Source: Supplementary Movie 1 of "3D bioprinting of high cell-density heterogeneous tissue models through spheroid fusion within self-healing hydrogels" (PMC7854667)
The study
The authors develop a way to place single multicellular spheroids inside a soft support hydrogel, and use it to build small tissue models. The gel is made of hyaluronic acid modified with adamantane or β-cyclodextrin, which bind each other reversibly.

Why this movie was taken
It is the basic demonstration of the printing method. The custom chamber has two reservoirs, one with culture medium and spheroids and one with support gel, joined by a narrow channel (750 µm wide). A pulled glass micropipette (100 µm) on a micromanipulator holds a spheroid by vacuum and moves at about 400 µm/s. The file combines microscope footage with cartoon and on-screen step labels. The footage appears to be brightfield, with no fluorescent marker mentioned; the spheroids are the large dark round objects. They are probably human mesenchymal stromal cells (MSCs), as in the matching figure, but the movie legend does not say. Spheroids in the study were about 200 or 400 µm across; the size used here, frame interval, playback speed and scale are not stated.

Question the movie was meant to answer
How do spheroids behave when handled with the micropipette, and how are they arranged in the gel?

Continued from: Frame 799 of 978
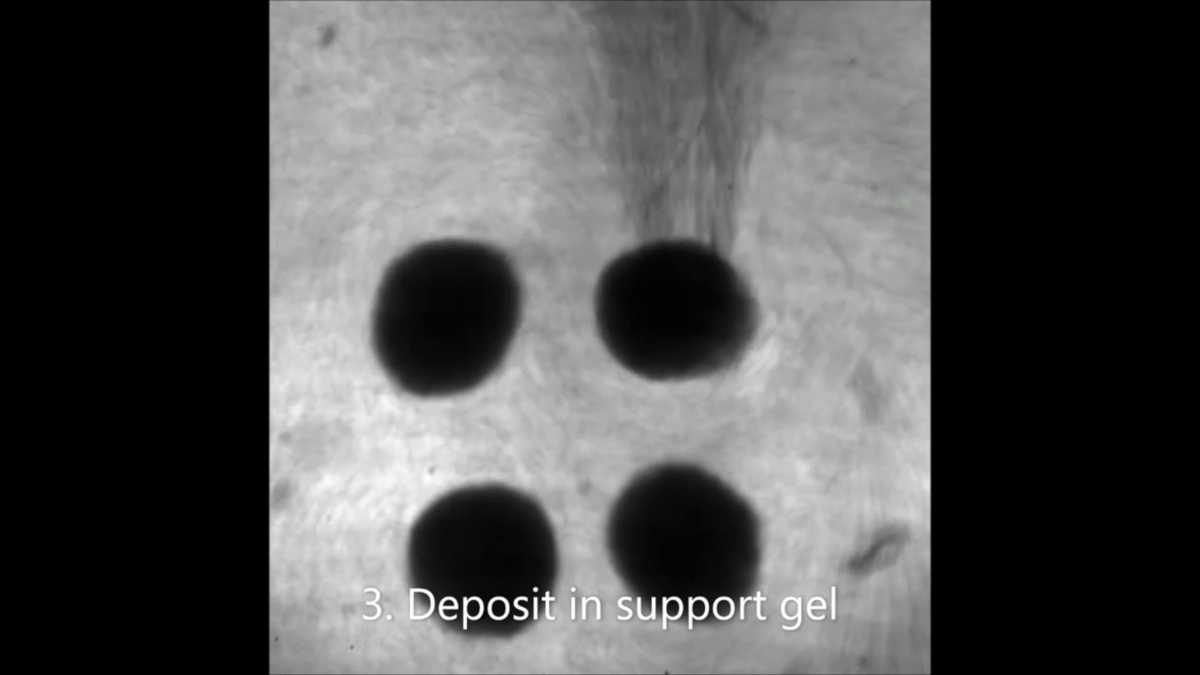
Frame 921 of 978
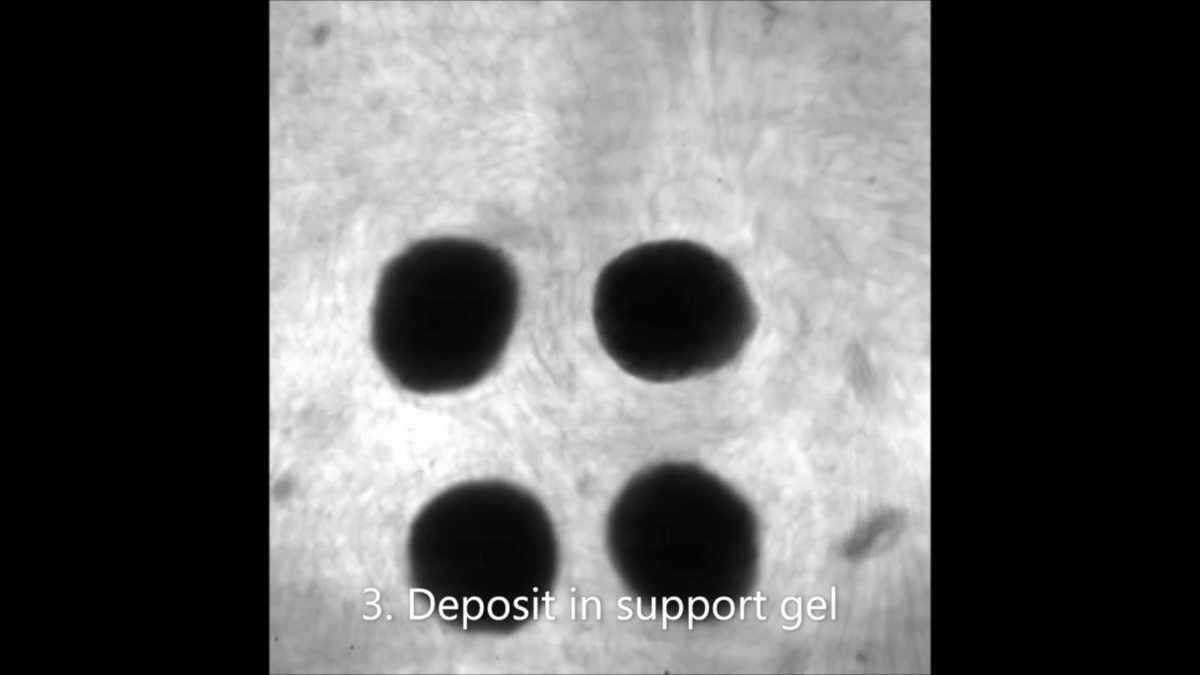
The fourth spheroid is released, and the gel holds it while the micropipette withdraws, answering the test left open. The tissue first eases forward by about 6% of its height with the rim still hidden against it. The rim then lifts off, yet the spheroid keeps moving forward, to about 11% in all, and nudges the spheroid ahead by 2% of its diameter. Movement that outlasts contact favours gentle outflow from the pipette over a push by the glass. No cells are tethered to the tip, the cap is evenly rounded, and the flattened shape persists without load, so it is intrinsic or at least long-lasting.

As the pipette leaves, the spheroid creeps back, fastest at first, almost to its pre-release position. Neighbours drift back by about 2–3% of their diameter and flank marks by about a tenth. The gel had therefore stored elastic strain, so the earlier stillness reflected bracing by the glass rather than full relaxation.

Most dark streaks leave with the pipette, so they were mainly the shaft or its shadow. The track differs little in brightness from the gel beside it and shows only faint streaks, unlike the bright wake left on entry to the gel. That is consistent with gel flowing back and host–guest bonds re-forming, though a thin dilute seam could be hidden. The four tissues remain separate.

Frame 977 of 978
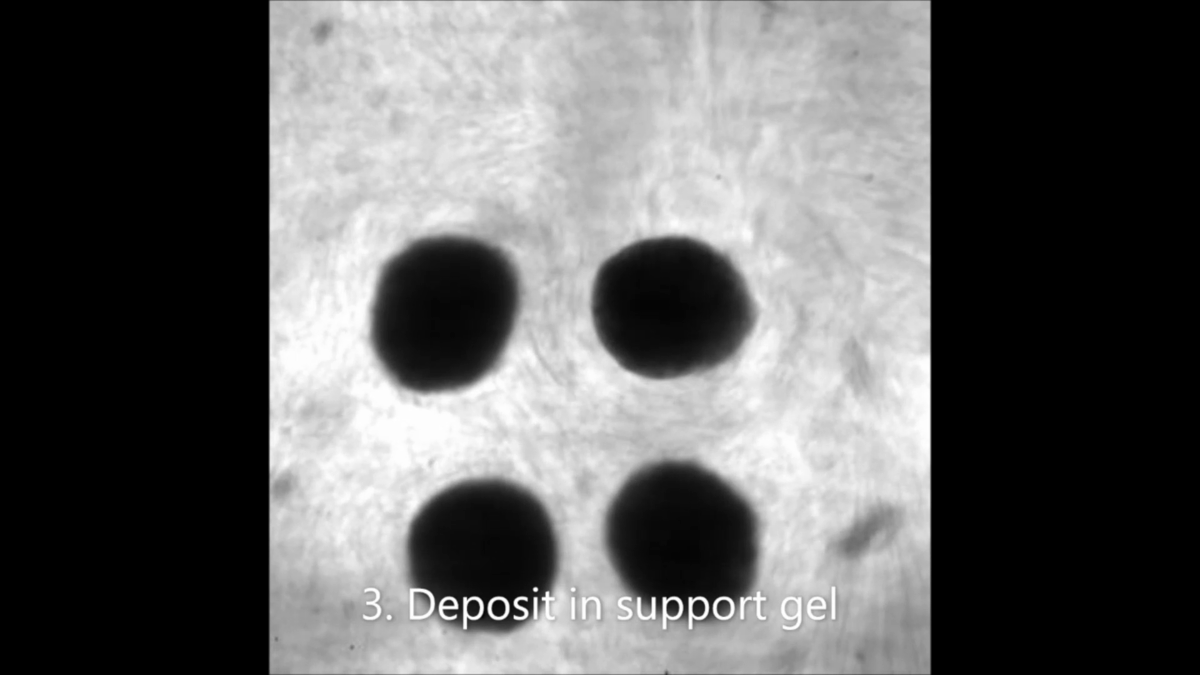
The gel is finishing its elastic recovery, and the four spheroids settle where they were placed. The newest spheroid creeps back by a further 3% or so of its height, mostly in the first half of the interval, then holds almost still. Its neighbours follow by about 1% or less, while marks in the flank gel move further back and slightly toward the track. These unequal shifts argue against a drifting view. The slowing fits a viscoelastic network: stored strain drives recoil, while adamantane–β-cyclodextrin pairs probably exchange and dissipate the rest. Recovery is incomplete: the neighbours end about a tenth of a diameter from where they lay before the fourth arrived.

The spheroid keeps its flattened shape and side bulge and loses no visible cells, so handling leaves no obvious deformation or fragmentation. Viability remains untested; in a similar method, stronger suction lowered the survival of MSC spheroids (PMC7695349). Faint streaks persist in the track, so its structure may not be fully restored.

The spheroids end as a rough square with gel between them. Their separation is expected, since fusion usually takes many hours to days in other work. The gel holds them against sideways drift here, but this view cannot show settling in depth.

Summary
The spheroid is a cohesive microtissue, probably of MSCs, moved by suction through a gel that yields and then partly recovers. It rests freely in what is probably medium (frames 1–83), is pulled abruptly onto the micropipette (83–99), and is carried off in one piece by about frame 150. After a cut, a gripped spheroid in the channel is drawn into the support gel (173–405). The gel parts around it and leaves a bright, probably medium-rich wake that narrows only slowly, while the tissue's outline stays nearly constant. After another cut, three spheroids are already in place and a fourth is pushed in beside them (407–677), displacing all three by about 7% of their diameter in the first push (407–493). At about 827 the rim lifts off, and the pipette withdraws; the spheroid moves forward briefly, then it and its neighbours recoil until about 957. Cell–cell junctions and matrix probably resist suction and drag, while reversible adamantane–β-cyclodextrin bonds probably let the gel yield and re-form. Neither the bonds nor cell viability is visible.

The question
The movie answers this clearly for handling and lateral arrangement, but only partly overall. Spheroids behave as cohesive soft solids: suction captures one whole (97–99), it survives carrying (127–149), another withstands gel drag (271–405), and another detaches without visible cell loss or lasting dimple (827–921). At the end, four separate spheroids form a rough square surrounded by gel (977). After release the fourth recoils by about 13% of its height and its neighbours by 2–4% of their diameter, then all hold still. However, cuts before 173 and 407 prevent following one spheroid throughout, and only the fourth's placement is shown. Suspension in depth, cell survival, long-term stability and fusion are not shown.

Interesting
1. Placing the fourth spheroid displaces its neighbours, which recoil only partly and end about a tenth of a diameter from where they began (407–617, 857–977). The gel may mechanically couple the tissues, limiting placement accuracy at close spacing. I am confident of the movement, less so of its cause. Beads tracked in gels of different stiffness, at several pipette speeds, would test this.

2. The wake on entry is nearly as bright as medium and narrows by only about 5% over some 30 frames (293–405), and faint streaks persist in the later track (977). The study's bead-labelled gel movie also shows a bead-free track that narrows slowly, so healing probably lags behind the moving tissue. Whether the seam stays dilute or aligned, and later guides cell migration, is a guess. Fluorescent hyaluronic acid, local rheology and days-long imaging of cell outgrowth could test it.

3. The fourth spheroid keeps its flattened shape and side bulge after unloading (677–977). This probably reflects existing shape or slow tissue relaxation, with moderate confidence that it is not brief compression. Imaging before pickup and for hours after release, with and without myosin inhibition, plus viability staining at the gripped cap, would separate shape memory from injury; in a similar method, strong suction lowered MSC spheroid viability (PMC7695349).

